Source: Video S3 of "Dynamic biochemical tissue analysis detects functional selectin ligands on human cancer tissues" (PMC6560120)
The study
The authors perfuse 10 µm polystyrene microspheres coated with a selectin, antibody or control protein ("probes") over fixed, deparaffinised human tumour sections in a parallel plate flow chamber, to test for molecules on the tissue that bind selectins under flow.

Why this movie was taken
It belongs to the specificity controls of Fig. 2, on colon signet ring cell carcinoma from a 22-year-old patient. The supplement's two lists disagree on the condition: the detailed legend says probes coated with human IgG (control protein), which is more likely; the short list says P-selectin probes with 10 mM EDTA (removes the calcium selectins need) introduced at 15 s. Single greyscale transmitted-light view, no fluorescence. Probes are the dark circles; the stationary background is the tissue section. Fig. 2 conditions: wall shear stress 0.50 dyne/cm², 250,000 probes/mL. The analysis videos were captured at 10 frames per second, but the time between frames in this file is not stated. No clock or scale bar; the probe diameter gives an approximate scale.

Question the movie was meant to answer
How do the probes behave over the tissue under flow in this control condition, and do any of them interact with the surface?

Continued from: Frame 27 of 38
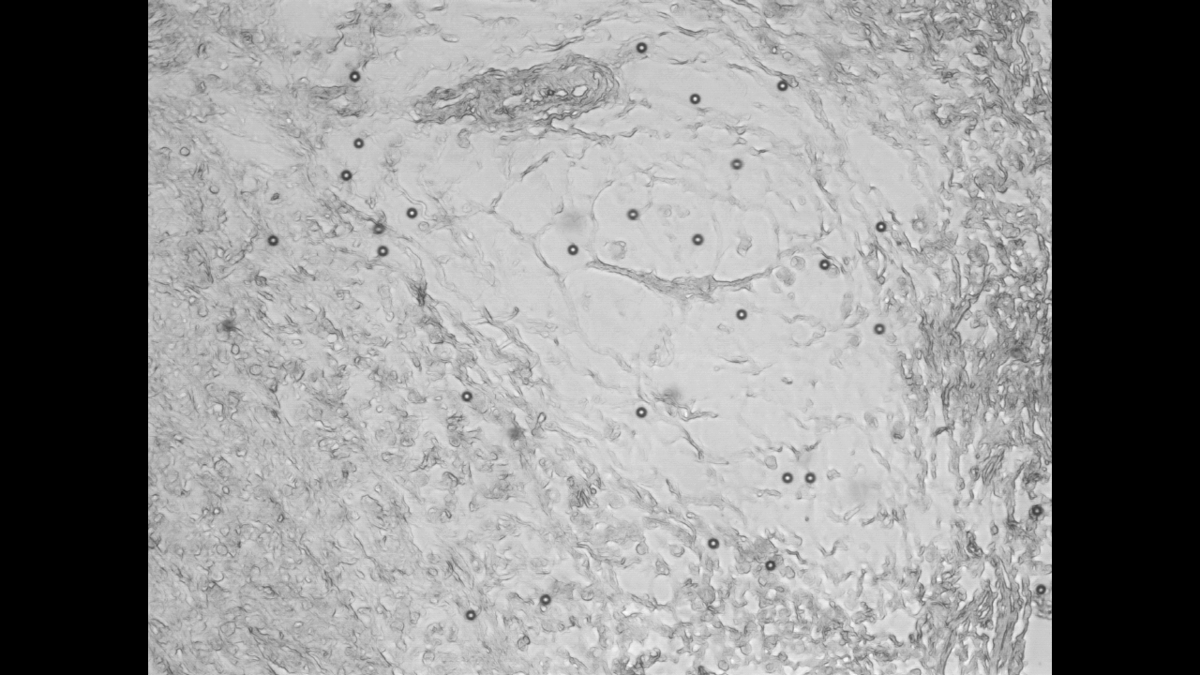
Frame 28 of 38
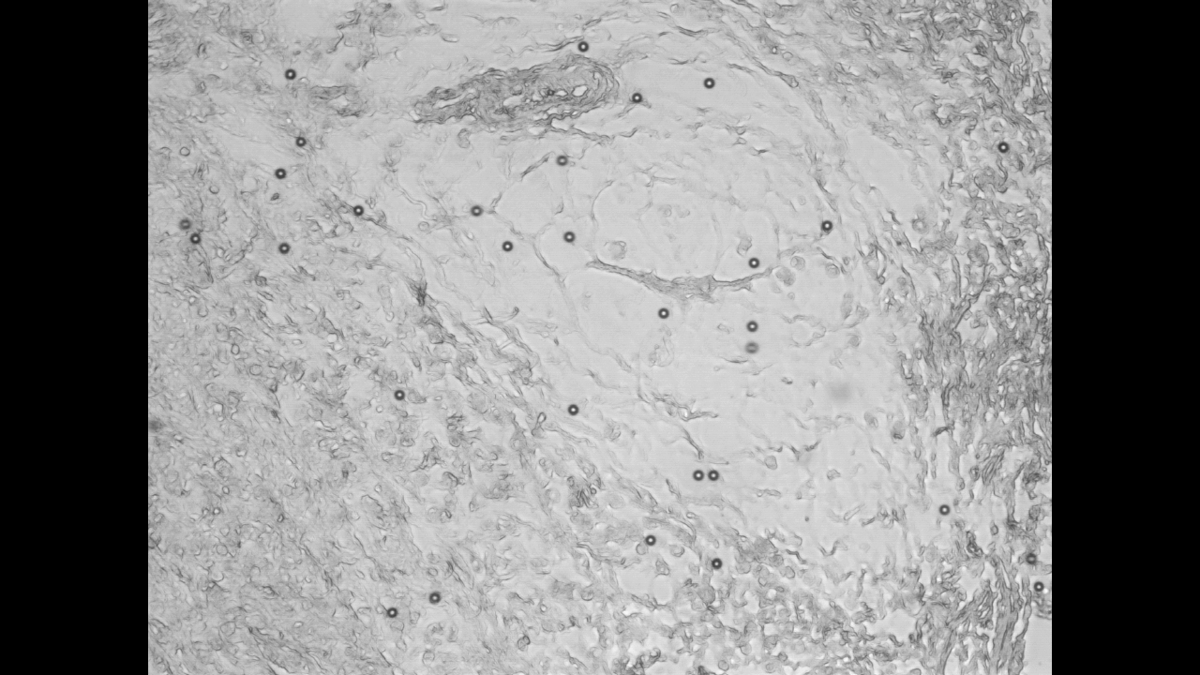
The tissue still has only one probe in its grip. The probe beside the lower dense tissue has shifted by about a quarter of a diameter, equally sideways and downstream, while typical neighbours cover roughly 4 to 7. After inching along since it came into view, it now looks more like very slow creep than firm arrest, so last note's pause was brief. The continued diagonal path makes a raised edge deflecting the probe the likelier cause, with weak nonspecific contact possible. A second probe has just entered close by, but its speed cannot yet be judged.

Everything else is carried by fluid. In the pair over the lower pale region, the trailing probe keeps gaining, leaving them almost touching as both travel about 6 to 9 diameters; a slight height difference probably explains it, not a held leader. Two slightly defocused probes cover about 15 to 16 diameters, one from the dense upstream margin, again fitting height in the shear gradient.

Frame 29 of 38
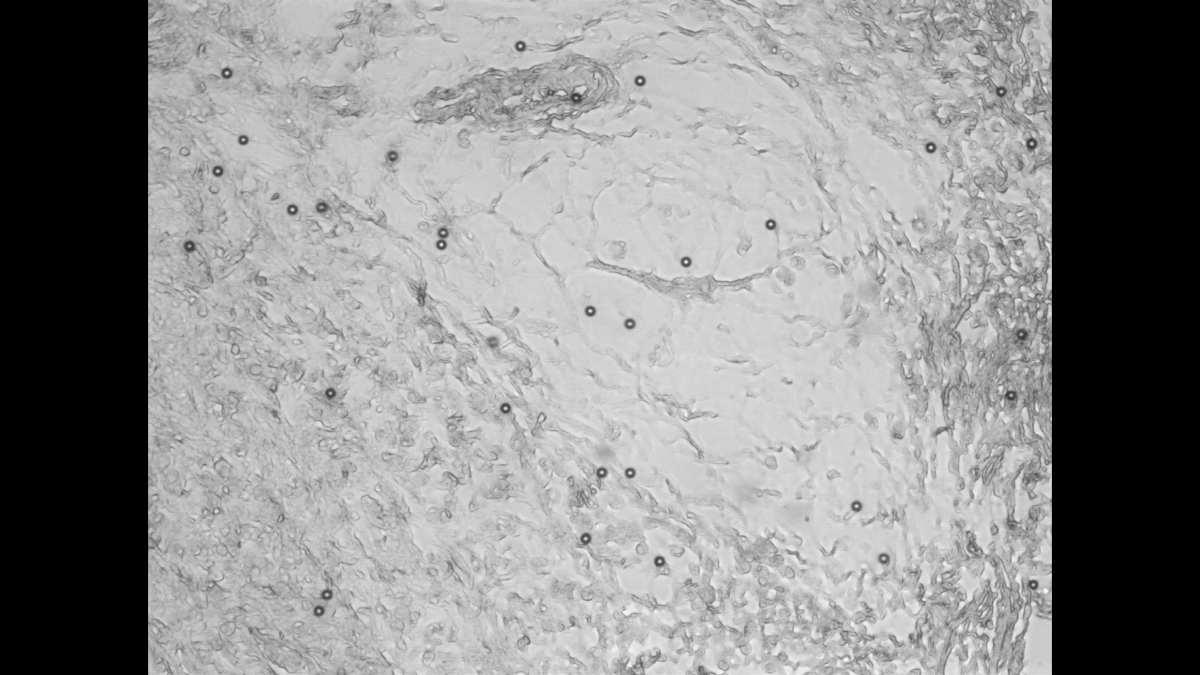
The tissue is slowing its one held probe, not arresting it. The probe beside the lower dense tissue has crept about half a diameter, roughly a tenth of a typical probe's step, so last note's reading of slow creep is strengthened. Since it came fully into view it has slid about two-thirds of a diameter across the stream for one along it, a path that suits sliding along raised tissue better than rolling on bonds. The probe that had just entered beside it was swept about 12 diameters onto the pale region. That patch therefore does not hold every passer-by; the creeper probably rides lower, dragging over relief or weak nonspecific contacts, though very slow rolling cannot be formally excluded.

Elsewhere transport looks hydrodynamic. A probe now over the presumed vessel kept pace with its neighbours, and a defocused one near the mucin-like region probably covered about 25 diameters, as expected higher in the shear gradient. The nearly touching pair has separated to more than two diameters. I cannot tell whether the leader drew ahead or the follower passed, but in either case the probes did not stick to each other.

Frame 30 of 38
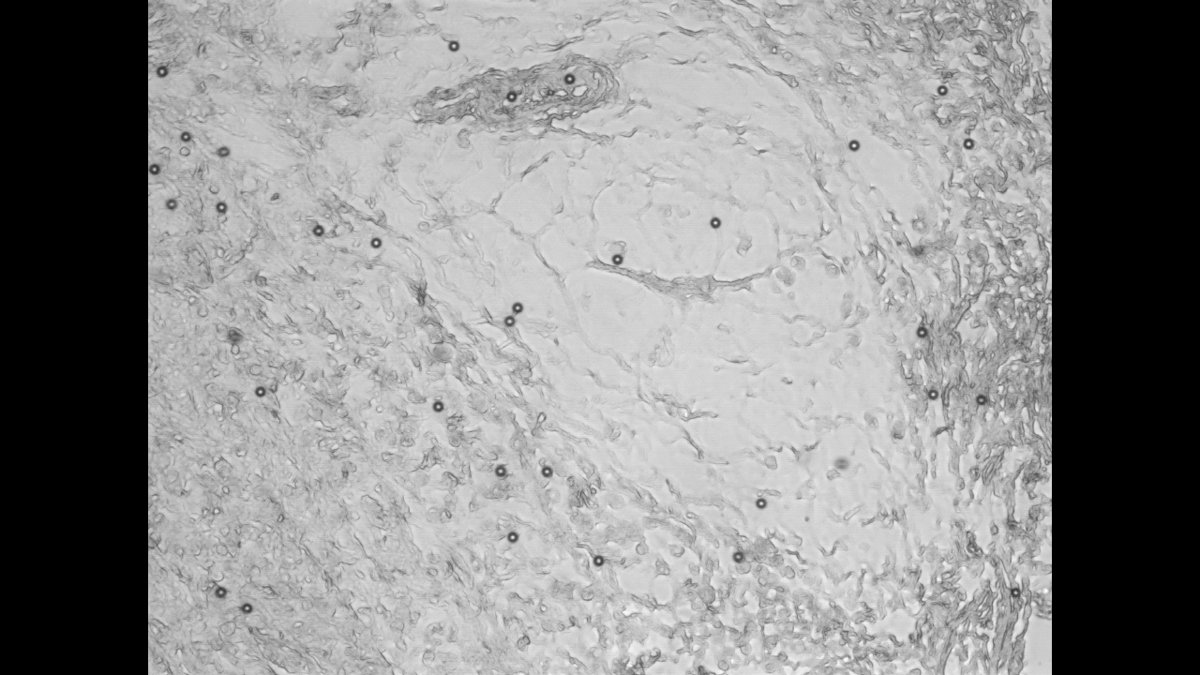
The held probe is working loose, and its path points to an obstacle in the tissue. Beside the lower dense tissue it has moved about one and a half diameters, its largest step yet but still only about a third of a typical one. It also changed course: having crept to one side of the stream until now, it swung back the other way by about two-thirds of a diameter, onto the fibrous strands, while its neighbours ran almost straight. Sliding up to the end of a raised ridge and slipping round it would explain this bend better than selectin rolling, which normally follows the flow, though weak nonspecific contact may add friction.

Elsewhere the tissue releases everything. The newcomer that passed the creeper kept its pace of about 12 diameters as it crossed from the pale region onto dense tissue. Two probes in the mucin-like region drew level, the follower apparently covering about 10 diameters against 6. Two others crossed the presumed vessel at ordinary speed, and one skirting the thick strand in the pale region was not caught, so contact alone still produces no general adhesion.

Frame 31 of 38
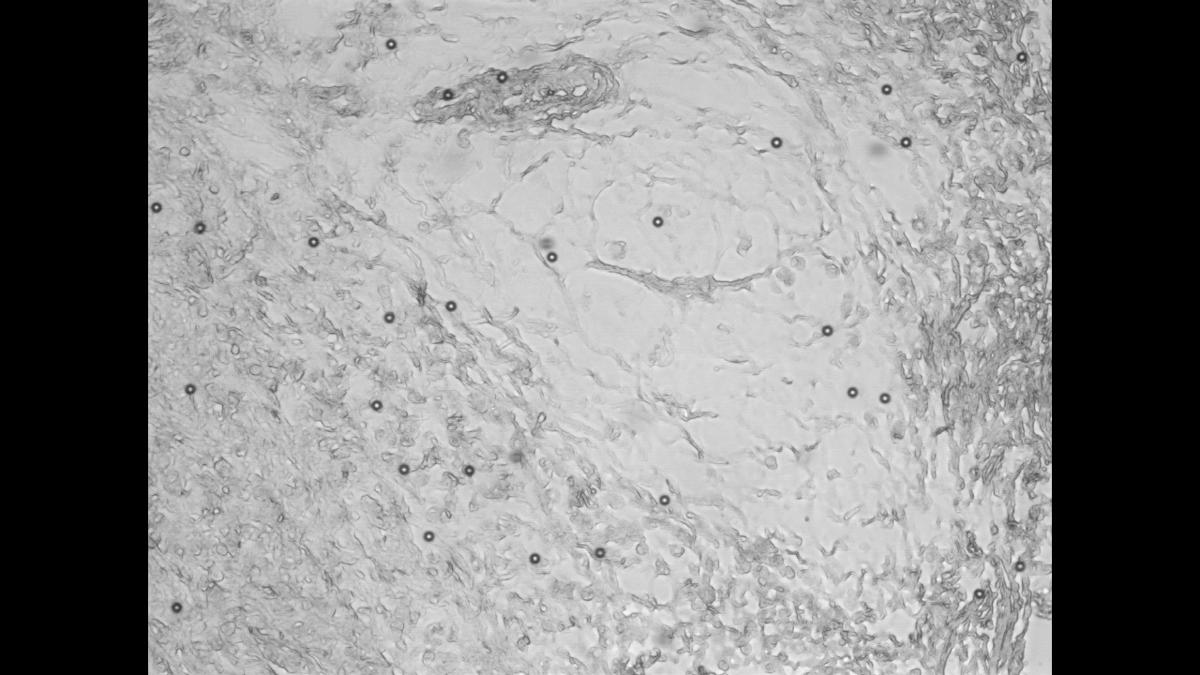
The tissue is losing its grip on its one held probe. At the dense margin it has moved about three diameters, its largest step so far and a little over half that of the slower free probes (about 5 to 6). The sideways drift has almost ended, so it now nearly follows the stream. That fits a probe riding past raised strands and regaining clearance, although the failure of weak nonspecific contacts would look similar. The probe newly visible beside it is too far to the side to be the same one, but its own speed is not yet known.

Nothing else is retained. The two probes that had drawn level over the mucin-like region have separated: the overtaker covered about 11 diameters to the other's 6, and carried its speed onto dense tissue. The fast newcomer crossed dense tissue at about 12 to 13 diameters, and two others passed over the presumed vessel at ordinary speed. Height in the shear gradient still explains these differences better than tissue binding.

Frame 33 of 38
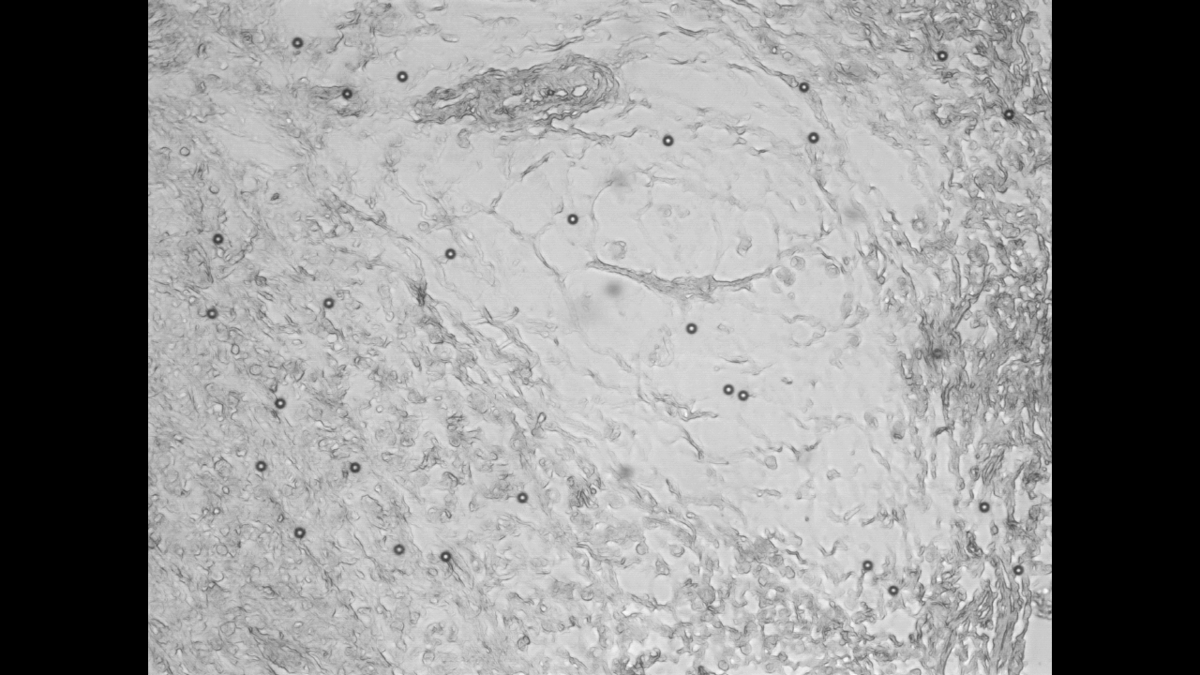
The tissue has released its only held probe, so its grip was temporary. The former creeper left the dense margin and moved about 7 diameters nearly straight downstream, matching the slowest free probes (about 7.5 to 8). It regained speed without hopping or pausing, as expected if it cleared an obstacle and returned to near-wall flow. Failure of weak nonspecific contacts could look the same, but nothing supports sustained rolling. The newcomer beside it went about 12 to 13 diameters and overtook it.

Relief may briefly slow another probe: while crossing the dark fibre knot beside the pale region, it moved about 2.5 diameters, then about 8. Nearly all others only doubled their step, again the shared timing change, so this one truly sped up, probably by gaining clearance.

Both probes over the presumed vessel moved off it at ordinary speed. Over the lower dense tissue, one probe covered about 17 diameters and overtook another moving 7 to 8, which still fits different heights in the shear gradient.

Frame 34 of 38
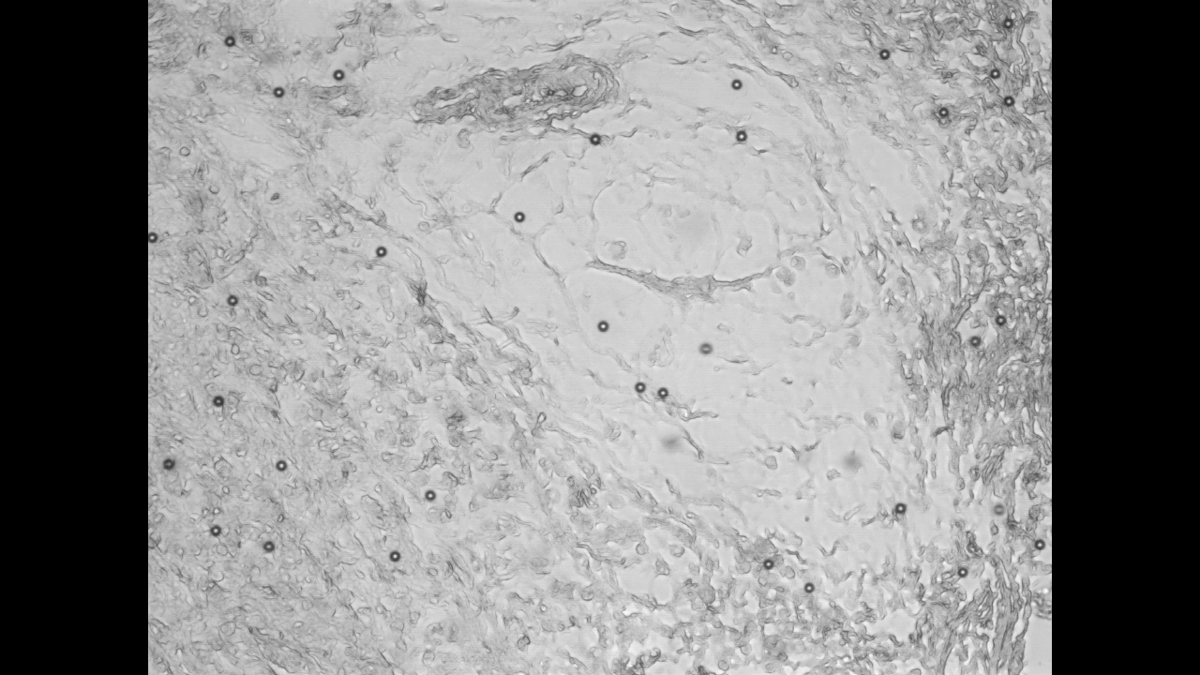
The tissue still holds nothing, and the stream carries its former captive as a free particle. The probe I take to be the creeper moved about 7 diameters over the lower dense tissue, well above the slowest probes (about 4.5 to 5). Last note's match to the slowest was therefore a stage of recovery. Gaining this speed over dense tissue fits lift-off from local relief into faster fluid; a broken nonspecific contact would also allow it, but no lasting adhesion remains.

The probe slowed at the fibre knot kept its regained pace of about 8 diameters. A nearly touching pair drew slightly apart as it reached fibrous strands, so neither partner was snagged. On dense tissue, neighbours again covered about 4.5 and 11 diameters, while a defocused probe probably covered about 20 from the dense margin into the pale region, as expected from different heights in the shear gradient. Several newcomers over the upstream tissue cannot yet be judged.

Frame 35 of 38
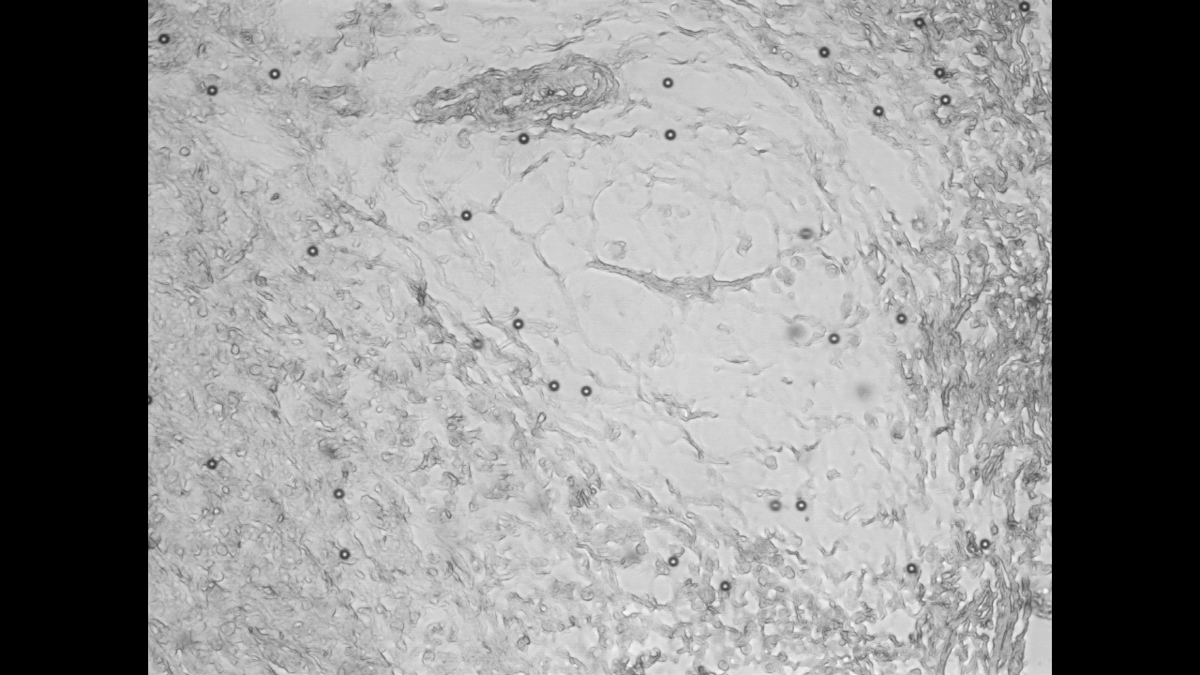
The tissue still captures nothing, and the probes that had just entered over its dense upstream side prove to be drifting freely. All moved, the slowest by about 4.5 to 5 diameters, others by about 8 to 12. An equally slow probe in the mucin-like region and another on the far dense tissue show that low speed is not peculiar to one tissue type, so clearance from the wall remains the better explanation.

The presumed former creeper kept its pace of about 7 diameters, with no sign of being recaptured. The fibre-knot probe has probably left downstream. The close pair crossed the fibrous strands and kept separating, its leader covering about 7 diameters against 6.5.

Over the lower pale region, a defocused probe covered about 19 diameters and overtook a sharp one going about 8, nearly along the same line, without pausing or sticking. This again fits faster fluid higher in the shear gradient, though brief contacts between frames could be missed.

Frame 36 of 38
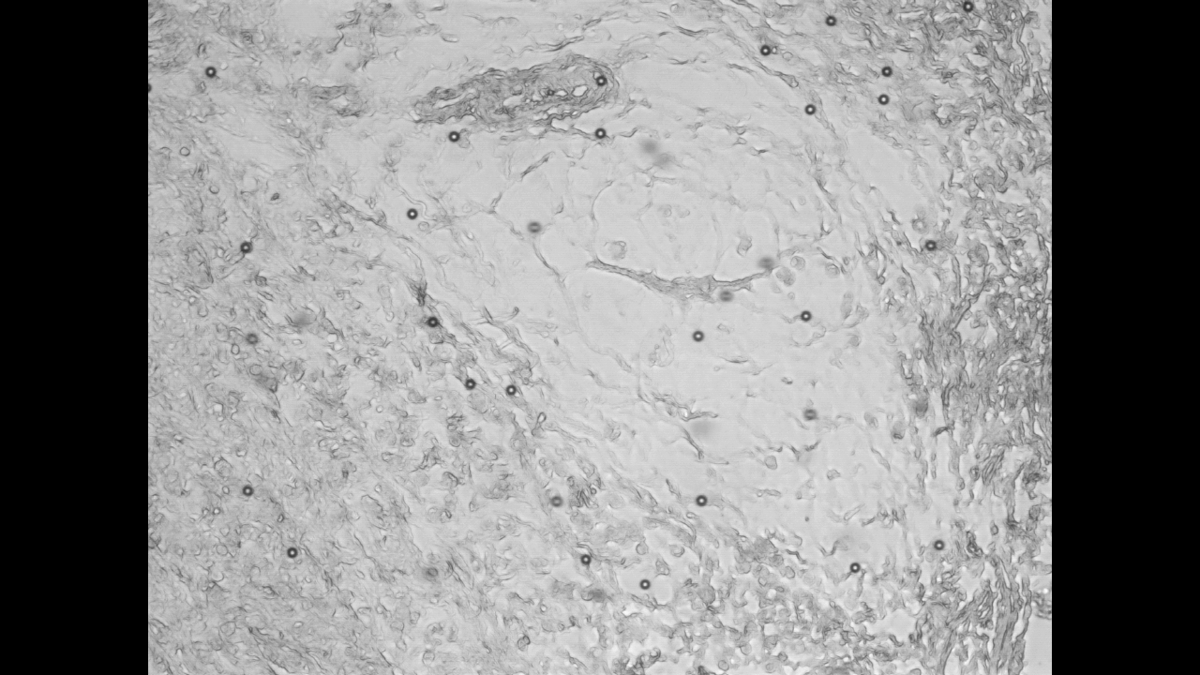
The tissue still holds no probe, and its most recent captive remains free. The presumed former creeper moved about 6.5 to 7 diameters over the lower dense tissue, essentially its earlier pace, so its hold left no lasting drag.

Contact sites that might have snagged a probe again failed to do so. One reached the presumed vessel wall after about 5.5 diameters, level with the neighbour passing below it at nearly 6. Another ran onto the fibres near the knot, at about 7. The separating pair crossed onto the fibrous margin, its leader still gaining at 7 to about 6.

Over the lower pale region, a slightly defocused probe pulled far ahead of the sharp one behind it, about 18 diameters to 8, as expected from height in the shear gradient. The slowest probe, squeezing past a dark tuft of upstream dense tissue, advanced less than 4, down from about 4.6, while others there kept moving faster. Drag from running close over that relief, or weak friction, could explain it, but nothing resembles the sustained slow rolling of selectin bonds.

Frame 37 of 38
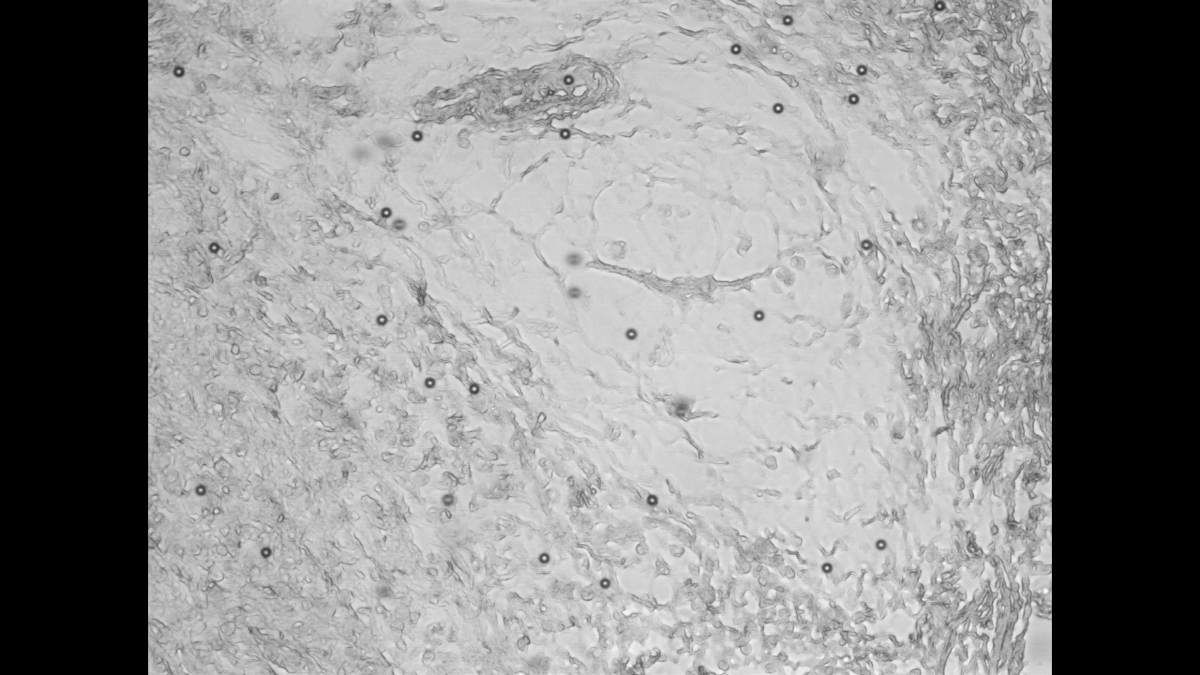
The tissue still holds nothing. Nearly all sharp probes covered roughly half their previous distance, about 2 to 4 diameters. Slowing shared over vessel, mucin-like and dense areas is again the timing change, not adhesion.

One probe broke that pattern and truly sped up. The slowest of the last note, now clear of the dark tuft in the upstream dense tissue, covered nearly 5 diameters in the short interval, about two and a half times its former pace. Having probably been dragged close over the relief, it seems to have been lifted into faster fluid on passing it; release of a weak contact could look similar.

The probe at the presumed vessel wall moved across it by about 3 diameters, level with its neighbour below, so the wall gave it no extra grip. The one on the fibres by the knot cleared them at about 4, and the presumed creeper kept going at about 3.5.

Speed rises with defocus: slightly blurred probes made about 9 to 13 diameters, a more blurred one about 16, and the blurriest pair probably 23 to 26. This graded pattern supports height in the shear gradient as what sets speed. Another defocused probe now overlaps fibres in the lower pale region, where one view cannot show contact.

